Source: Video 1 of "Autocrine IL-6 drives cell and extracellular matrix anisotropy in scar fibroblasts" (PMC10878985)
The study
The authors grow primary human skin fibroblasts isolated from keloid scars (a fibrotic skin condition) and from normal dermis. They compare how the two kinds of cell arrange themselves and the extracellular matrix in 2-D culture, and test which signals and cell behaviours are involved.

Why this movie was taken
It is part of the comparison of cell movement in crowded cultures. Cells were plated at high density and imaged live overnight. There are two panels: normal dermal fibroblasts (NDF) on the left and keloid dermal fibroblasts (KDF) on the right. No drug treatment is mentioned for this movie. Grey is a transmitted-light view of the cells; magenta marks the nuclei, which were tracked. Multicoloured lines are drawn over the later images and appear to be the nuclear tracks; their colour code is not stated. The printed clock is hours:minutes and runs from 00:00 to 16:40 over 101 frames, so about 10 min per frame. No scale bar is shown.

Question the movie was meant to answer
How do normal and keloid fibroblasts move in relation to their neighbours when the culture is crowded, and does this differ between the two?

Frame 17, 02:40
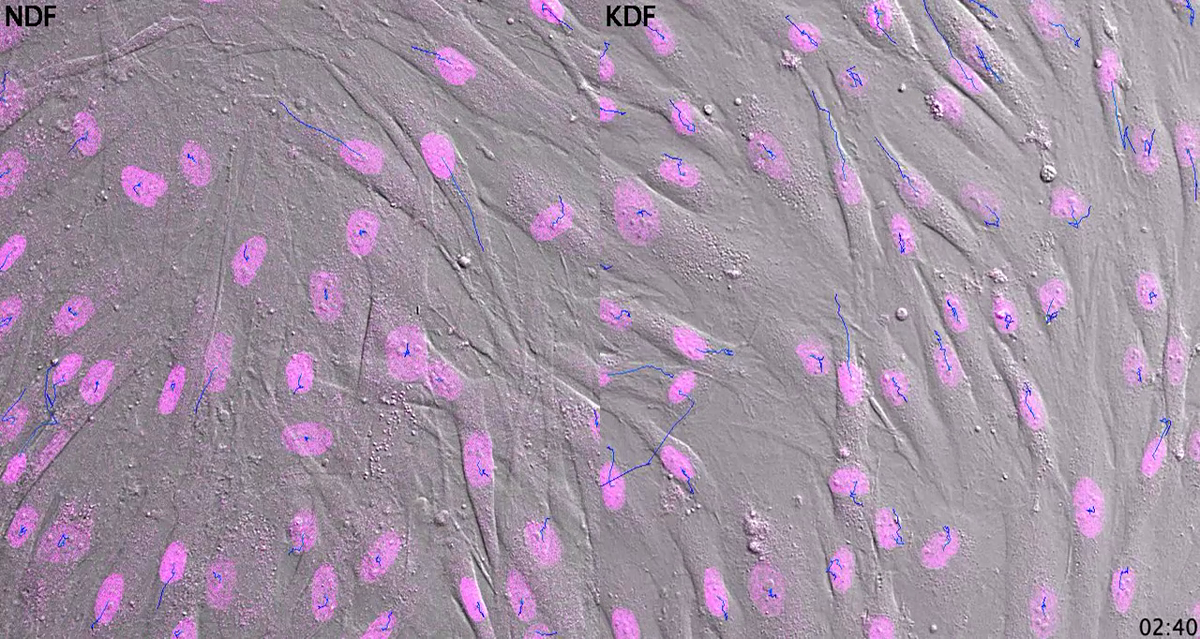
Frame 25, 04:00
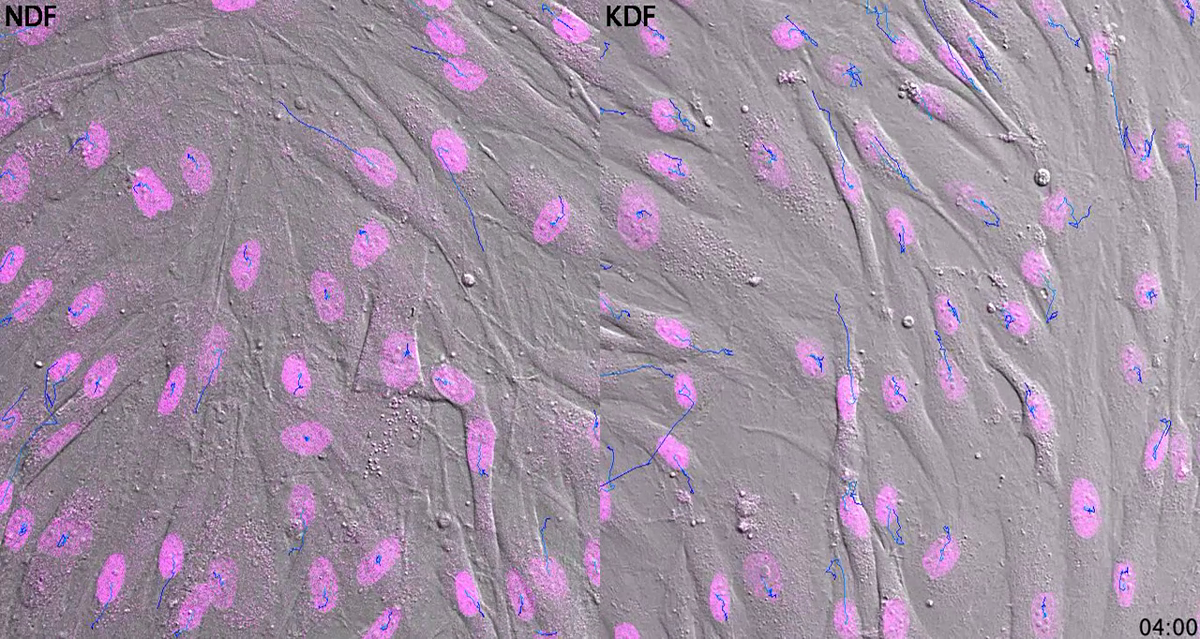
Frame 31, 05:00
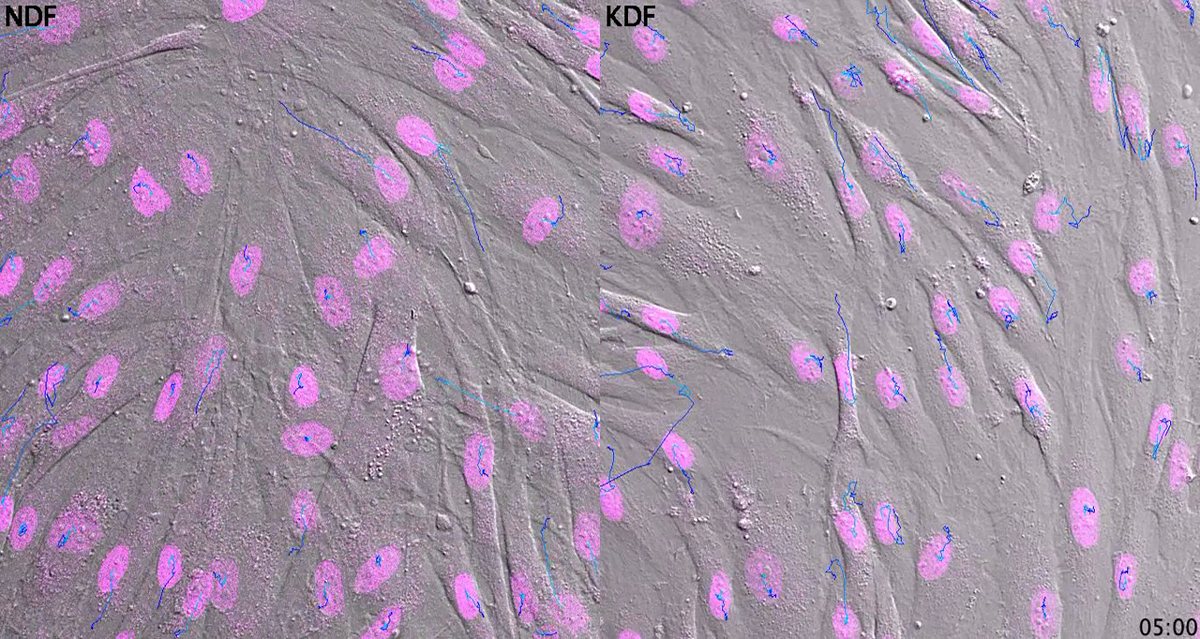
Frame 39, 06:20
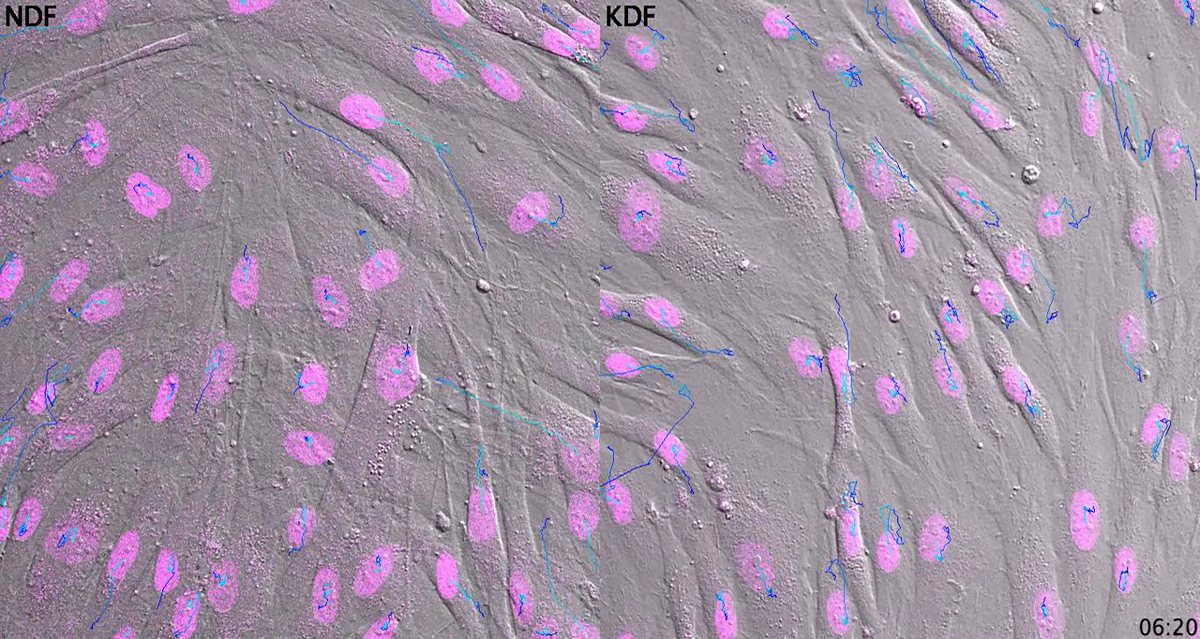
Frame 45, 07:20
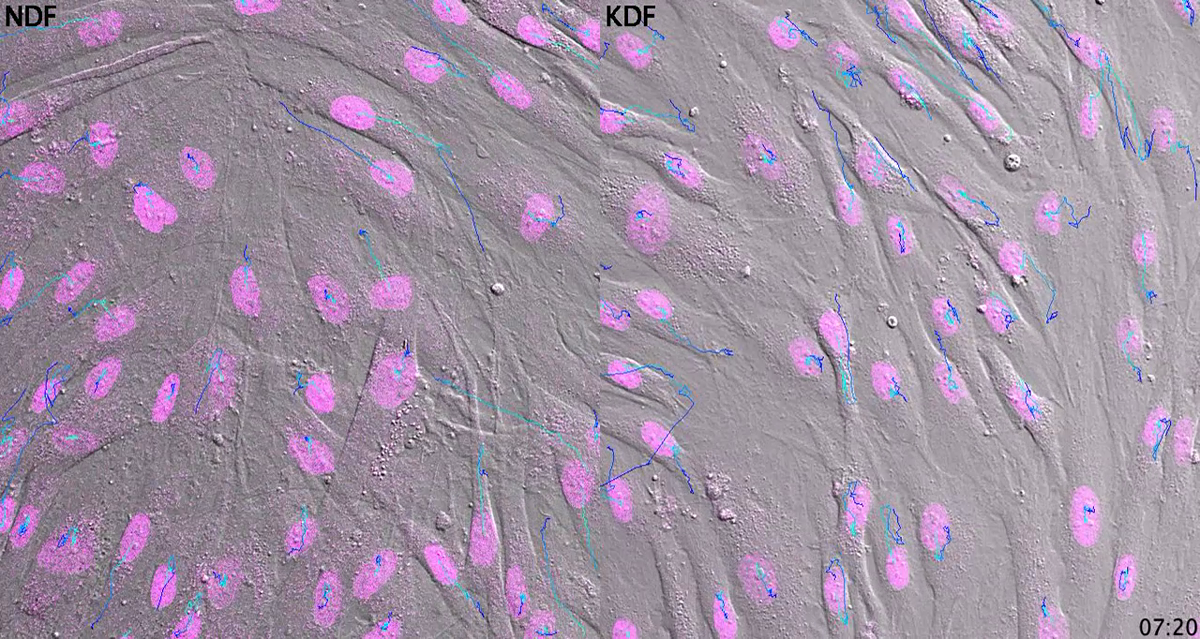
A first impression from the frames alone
Keloid fibroblasts reverse repeatedly on a stable axis, so polarity flips while the track persists. Seen: the steep keloid file goes down, stalls and reverses, and its middle nucleus descends again. Oblique keloid neighbours exchange order in opposite directions. Earlier measurements put net displacement at about a quarter of path length in keloid cells and about half in normal cells, with keloid paths no shorter. Known: elongated cells on aligned matrix can move either way along an axis. Inference: keloid cells have good axial guidance but unstable front-rear polarity, perhaps because contact ahead resets the front when climbing over is difficult. Shuttling could lay down or tug parallel matrix repeatedly without net migration. The reversals may have a characteristic period, either intrinsic or contact-triggered.

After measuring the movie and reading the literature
Crowded keloid cells turn back more often
In this one recording, 28 of 44 tracked keloid cell nuclei turned straight back at least twice along their line of travel, against 12 of 42 normal ones, while covering a similar total distance.

The limit comes first. There is one field of each cell type, and neither polarity, cell outlines nor matrix was labelled. Nothing here can speak for keloid donors in general or show a cause.

A fibroblast in a crowded sheet can lose ground by wandering off its line or by going back along it. The first reader proposed that keloid cells do the second. I tracked the nuclei independently of the drawn lines. At least two axial reversals occurred in 28 of 44 keloid tracks and 12 of 42 normal ones (30 and 15 after removing each panel's common motion). Total path was the same. So it is a difference of frequency: 16 keloid cells did not reverse repeatedly, and some normal cells did.

After three hours, keloid cells had lost memory of direction (-0.07, against 0.36 in normal cells) but kept memory of axis about as well (0.32 against 0.33; interval of the difference -0.18 to 0.17). Turning angles pile up at straight ahead and straight back. The steep file and oblique cells show this by eye, and the rest of the panel agrees.

Several results cut the other way. At one hour, uncorrected axis memory is lower in keloid cells. By six hours the direction difference is gone. The normal panel streams or drifts unevenly; removing this leaves no difference in net displacement and only a small one in the paper's 3-hour persistence (0.67 against 0.64). Order exchange is as common in normal pairs (8 of 33) as in keloid pairs (9 of 29). The keloid field is better aligned; matching leaves about one extra reversal per 100 frames, in only 15 pairs. Cell edges clearly follow the nucleus in 2 of 8 kymographs.

The proposed mechanisms are untested or weak. Intervals between turns look random, median 2.8 h, with no clear period. Nuclei ahead are no closer than nuclei behind at turns; one wide-cone comparison hints at crowding. Matrix tugging was not imaged.

The paper reports reduced persistence at confluence and attributes it to not climbing over neighbours. Supplemental Fig. 4B shows zigzag keloid tracks, with persistence from one replicate. I found no reversal count there, and no polarity flip in the model passages read. Back-and-forth motion along the long axis is already stated for fibroblasts and modelled with flips every 2.5 h (PMC10372565).

The behaviour is real in this field and of a known kind. What remains new is modest: more reversals in the keloid field, with the axis largely kept. Aligned normal cells from several donors, with a polarity reporter, would test it.

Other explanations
1. Field or donor difference: about 40%. The KDF field is better aligned (0.81 vs 0.68, p=0.0002) and has smaller nuclei; alignment enters the regression with a positive coefficient (2.1, its interval not reported). Only 15 pairs could be matched. Cannot be excluded.
2. Contact ahead resets the front (first reader; close to the paper's overlap avoidance): about 35% as a contributor. For: the paper's overlap, cadherin and sparse-culture data; nearest nucleus ahead in a 40-deg cone is 92 px at 62 KDF turns vs 104 px in steady motion (p=0.02, uncorrected). Nuclei within 28 px are rarer in KDF (10 vs 40 track-pair frames). Against: front and back gaps at turns are equal (92/92, p=0.45); 25-deg cone p=0.55; narrow lane p=0.07 in favour of no closer neighbours. Nuclei do not mark edges: undecided.
3. Common NDF motion widens the contrast. NDF nuclei share about 39 px down and 22 px right, but DIC blocks moved by unequal amounts, -1 to 17 px, so it is not pure stage drift. Correction halves 3 h polar memory in NDF and shrinks the 3 h persistence gap to 0.67 vs 0.64 (p=0.035). It explains part; the reversal counts survive (30 of 44 vs 15 of 42).
4. Tracking error: the authors' overlay has at least one straight jump across KDF nuclei; mine is independent and the named turns are visible by eye. About 5%.
5. Nucleus shuttling in a still cell: disfavoured in 2 of 8 kymographs, open in 6.
6. Passive sheet oscillation: KDF neighbour polar correlation is near zero (-0.04 to 0.14); tandem neighbours r=0.19, p=0.10. Unlikely.

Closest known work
NEAREST: PMC10372565 (opened). States that fibroblasts on 2D substrates move back and forth along their long axis without preferred direction, citing earlier work, and models random polarity flips with mean 2.5 h. Same: random axial reversal on nearly the same time scale (median 2.8 h between turns here). Left as new: only the keloid-normal difference in reversal number in this field and the polar-versus-nematic split of the lower persistence.
PMC11923915 (opened): dense neural progenitors show stochastic back-and-forth motion as an active nematic; other cell type.
PMC10878985 (source, opened): lower persistence and plotted tracks; no reversal analysis found.
PMC6481732 (opened): 3T3 cells on aligned fibronectin lines are MORE persistent, so alignment alone need not cause reversal.
PMC10019763 (opened): myoblast layers moving antiparallel; little overlap.
PMC9120158, PMC7648088: abstracts only.

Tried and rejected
Characteristic period: not found. Contact trigger by nuclear gap: lane and narrow cone null, wide cone weakly positive for KDF. Order exchange as keloid-specific: no, 9 of 29 vs 8 of 33 close pairs. Tandem coupling: r=0.19, p=0.10. Sheet oscillation: no. Drift as full cause: no, but it shrinks the effect and removes the net-displacement difference. Named cells alone driving the result: no. Difference at 6 h: absent. Two scripts stopped on coding errors; unfinished parts were rerun in checks. Claims narrowed after review: 'almost entirely' and 'mostly' flipping became 'much of, over 1-4 h'.

